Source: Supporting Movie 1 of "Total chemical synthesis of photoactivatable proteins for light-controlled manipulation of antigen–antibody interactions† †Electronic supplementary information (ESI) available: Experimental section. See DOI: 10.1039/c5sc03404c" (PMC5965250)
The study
The authors chemically synthesise hen egg lysozyme (HEL), a model protein antigen, with a light-removable group (NPE) on lysine 96, giving HEL-K96NPE. They test how B cells whose receptors (BCRs) are specific for HEL respond to this caged antigen with and without light.

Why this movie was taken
It follows BCRs at the cell-glass contact before and after a 405 nm laser exposure. Freshly isolated primary B cells from MD4 transgenic mice, which carry the HEL-specific HyHEL-10 BCR, were placed on glass coated with 10 µg/mL HEL-K96NPE. Red is surface BCR, labelled with an Alexa Fluor 647 Fab fragment against mouse IgM. Imaging is by TIRF, which shows only fluorescence close to the glass. Single panel; no clock or scale bar is visible in the frames seen. The authors state 156 frames, 3.2 s apart, about 8 min in all; the file has 166 frames, some repeated, so the exact time of each frame and of the laser exposure is uncertain.

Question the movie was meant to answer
Does the BCR signal at the contact with the glass differ before and after the laser exposure, and if so how, when and in which cells?

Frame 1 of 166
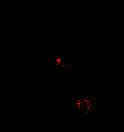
The cells are naive MD4 B cells, nearly all of whose surface receptors are the HEL-specific HyHEL-10 BCR, settling on glass that carries caged lysozyme. Lysine 96 lies in the face of HEL that HyHEL-10 grips, so the NPE group should block or weaken binding until 405 nm light removes it and restores the native side chain. In B cells meeting native surface-bound antigen, engaged BCRs are known to gather into microclusters, recruit Lyn and Syk, and drive actin-based spreading, which brings more receptors to the contact; contraction later gathers them centrally. The experiment asks whether uncaging starts this accumulation in cells already sitting on the antigen. The Fab label is monovalent, so it should report BCRs without crosslinking them.

At the start, presumably before the laser, little BCR lies within TIRF reach of the glass. One cell shows a compact patch with a few trailing puncta, and another a loose, broken ring of dim puncta around an emptier middle, with no dense central cluster in that cell. These probably reflect tentative touching by membrane ruffles or microvilli, perhaps with residual binding to the caged antigen. Other cells may rest nearby unseen, because TIRF cannot show receptors held farther from the glass.

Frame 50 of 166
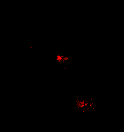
Before the laser, the two B cells keep making and losing close contact with the caged antigen, with no sustained BCR accumulation. Over about two minutes, the cell with the compact patch loses nearly all of it, rebuilds it in the same place and partly loses it again. The other cell's puncta rearrange continually, and it holds only about half as much BCR at the end of this period as at the start. Firmly bound receptors should stay put on immobile antigen, so this reversibility fits membrane ruffles carrying unbound or weakly bound BCRs in and out of TIRF range. Both cells dim gradually, so slight focus drift or bleaching may contribute. A stray punctum or two also touches down nearby just before the break.

BCR imaging then gives way to ten identical blank frames, which probably mark the 405 nm exposure: without them the file has exactly the 156 frames the authors state, and ten intervals match the 30 s exposure they give for their calcium movie. When the cells reappear, the compact patch has a second lobe and carries slightly more BCR than at any time before the light. The other cell is still within its earlier range, so any response has barely begun.

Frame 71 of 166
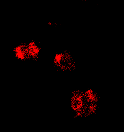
The B cells now engage the antigen: within about 15 seconds of imaging resuming, BCR at three contacts rises above anything seen before the light and keeps rising. In a little over a minute the lower cell spreads to about three times its starting footprint and holds about six times as much BCR. The middle cell keeps its old patch while sparse BCRs extend beside it, more than doubling its footprint. A third cell, marked before by little more than a lone punctum, gathers scattered puncta, then a dense patch at one side, and finally a second dense lobe opposite.

Onset this prompt and nearly synchronous in three cells, straight after the probable exposure, fits uncaging: restored lysine 96 would let HyHEL-10 bind, trapping receptors while signalling probably drives actin-based spreading. The dense patches lie off-centre, with no central gathering, so this looks like the spreading phase. A focus shift could brighten all the cells, but would not easily explain the third cell overtaking the middle one. The third cell may also have landed just then. Faint puncta that appear in the last frame of this interval may mark a fourth contact.

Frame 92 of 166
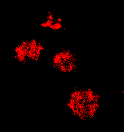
The B cells consolidate their hold on the antigen over roughly another minute, filling in their contacts with BCR while still spreading, though more slowly. All three footprints widen by about 30%. BCR roughly doubles in the lower and middle cells, so their contacts also become denser; in the third cell it rises by about half, more nearly in step with area. The third cell's two lobes join into one continuous contact, and its densest patch persists at first, then loosens as receptors become more evenly spread. The middle cell fills in from its old patch around the rim, leaving a sparser centre. This probably means that more receptors are captured as the membrane flattens and advances on the glass, with no central gathering yet.

The faint puncta noted earlier do mark a fourth contact: they shift and regroup for most of the interval, then in about ten seconds become a dense, irregular patch with short projections. This late, separate rise argues against focus drift as the main cause. It also shows that onset is not synchronous in every cell: this one may have responded late to uncaged antigen or only just settled. A few puncta at the field's edge may be another cell.

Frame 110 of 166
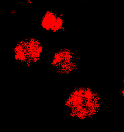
The fourth B cell now drives the response. BCRs fill the gaps between its projections within about ten seconds, turning the ragged patch into a solid contact. Over the next 45 seconds or so it both spreads and packs: its footprint grows by about a third while receptor density also rises, until it is the densest contact in the field despite its small footprint. Because its area grows, the density probably comes from capture of BCRs arriving by membrane flattening and lateral diffusion rather than from contraction. Display saturation hides any microclusters inside.

The earlier responders spread more slowly, by roughly 10–15% over the interval, and differ in BCR gain. The lower cell gains about 40%, becoming denser mainly on one side and filling its emptier middle. The third cell gains about a quarter, with receptors concentrated on opposite flanks, and the middle cell fluctuates with little net gain. Such unequal behaviour argues against a shared focus shift, and may reflect differences in receptor number, landing time or local uncaging. No cell shows clear central gathering. New puncta at the field's edges may be further cells touching down.

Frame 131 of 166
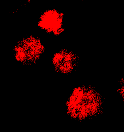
The fourth B cell keeps spreading, now by visible protrusion. Within about ten seconds it pushes out two pointed projections on opposite sides. Over most of the next minute these largely persist while the membrane between them fills, leaving a solid contact about 30% broader, with a small loop at its edge. Protrusion before filling suggests actin pushes membrane onto fresh antigen and newly engaged BCRs then hold it there, although neither actin nor signalling is labelled.

The earlier responders nearly level off and redistribute receptors within their contacts. The third cell's total BCR stays flat; it retains a dense patch on one flank while the opposite flank loosens. The lower cell gains a little and then levels, ending with BCRs denser along one side. The middle cell's puncta fluctuate around a small gain. This retention contrasts with the touch-and-release before the light and fits continued antigen engagement, though bleaching and saturation could mask slow gains. No cell shows clear contraction or central gathering. The cell at the field's edge extends its contact inward and gains BCR severalfold from a very small start, probably another late responder.

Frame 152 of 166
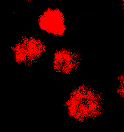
The fourth B cell completes its newest protrusion: BCRs fill the looped projection over roughly 45 seconds, until it becomes a solid lobe continuous with the main contact. Other projections along its edge come and go, so only some membrane extensions become lasting contact. On antibody-coated glass, B cells likewise retract many short filopodia or engulf them in new lamellipodia (PMC6591008). Here, receptors binding uncaged antigen probably hold the new membrane down, while unanchored edges retract.

The other cells resume a slow gain instead of staying level. The third and middle cells each take up about a quarter more BCR and widen by 10–15%: the third sends a small point outward beside its flank patch, and sparse BCRs reach farther from the middle cell on the side opposite its old patch. The lower cell also widens by about 10%. Its dense flank loosens within about ten seconds, leaving BCRs around a slightly sparser middle, though that side stays a little richer overall. A cell labelled with a fixed pool of dye can only gain signal here by bringing more receptors near the glass, so engagement continues without contraction or a stable central cluster, although saturation hides the fourth cell's interior.

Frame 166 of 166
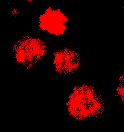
The B cells end the movie still holding broad, BCR-rich contacts, and in the last 45 seconds or so spreading is slow. The fourth cell nearly levels off, gaining about 5% in visible BCR, though saturation could hide more. It extends a small projection from one side within about 15 seconds; this persists to the end, but the notch behind it is only partly filled, so it looks like another early round of protrusion before capture. The lower cell strengthens the dense BCR along one flank and largely keeps it, so its one-sided enrichment recurs. Receptors therefore probably remain mobile or exchange at the contact. The third and middle cells fluctuate around a further gain of roughly 10%. Faint puncta near the fourth cell gather into a small cluster, perhaps another cell touching down.

Overall, sparse, reversible contact before the probable exposure gives way to sustained BCR accumulation in four cells, within seconds in three and more than a minute later in the fourth. This fits uncaging restoring HyHEL-10 binding, but possible late settling and the lack of an unlit field prevent proof from this movie alone. No clear contraction or central gathering appears.

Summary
HyHEL-10 receptors on naive MD4 B cells recognise a face of lysozyme that includes lysine 96. Caging that residue should weaken binding, and 405 nm light should restore it. Receptors that bind fixed antigen are then held at the glass, and their signalling is known to drive actin-based spreading, which brings in more receptors.

For about 2 min (frames 1–39), two cells make sparse contacts that come and go. Ten blank frames (40–49) then probably mark the laser exposure. Within about 15 s of imaging resuming (frames 50–54), BCR starts a lasting rise at three contacts, which are broad by about 1.1 min (frame 71) and keep filling to 2.2 min (frame 92). A fourth cell forms a ragged patch by then, is the densest contact by 3.2 min (frame 110), and spreads until it nearly levels off after 5.4 min (frame 152). The earlier responders spread more slowly but still widen by about 30–45% between frame 92 and the end (frame 166, about 6.2 min after imaging resumes). No clear contraction or central gathering appears.

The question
Yes, the BCR signal differs: sparse and reversible before the probable exposure, dense and sustained after it. The two cells present from the start both respond, from about frames 52 (middle) and 54 (lower). Their displayed signal ends roughly 30- to 40-fold above its pre-light mean, although display scaling probably exaggerates this. The third cell's site is nearly empty before the light and rises from about frame 54. The fourth shows its first puncta at frame 71 and rises steeply from about frame 89. The edge cell gains last, after about frame 97.

The prompt rise in both cells already touching the antigen fits uncaging. The third, fourth and edge cells may simply have landed late. The blank frames carry no label, so reading them as the laser is an inference, though removing them leaves exactly the stated 156 frames. No unlit field or uncaged-antigen control appears here. In the authors' companion calcium movie, the cell on unlit caged antigen stays small and dim while the one on light-treated antigen brightens repeatedly, which supports a need for light, with one main cell per panel.

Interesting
1. The middle cell's compact patch nearly vanishes before the light, re-forms in the same place, and remains its densest region to the end. Early touching may mark a preferred site, such as a polarised membrane domain or locally dense antigen. Fairly sure of the persistence, unsure of the cause. Test: label antigen and actin, and track the patch through uncaging.

2. The fourth cell extends projections and loops that fill with BCR afterwards, while others come and go. Receptor capture may stabilise exploratory protrusions. Fairly sure of the sequence, less of the mechanism. Test: image F-actin with BCR, and inhibit Arp2/3 or Syk.

3. Six minutes on, contacts are still widening slowly in most cells. The sparse centres of the lower and middle cells have largely filled, but no compact central cluster forms. Immobile antigen may resist gathering: B cells on antibody-coated glass also spread continually for about 10 min, whereas those on antigen-bearing cells gather receptors centrally within about 10 min (PMC6591008). Moderately sure, though saturation hides the fourth cell's interior. Test: single-receptor tracking, and comparison with mobile antigen on lipid bilayers and with native HEL on glass.

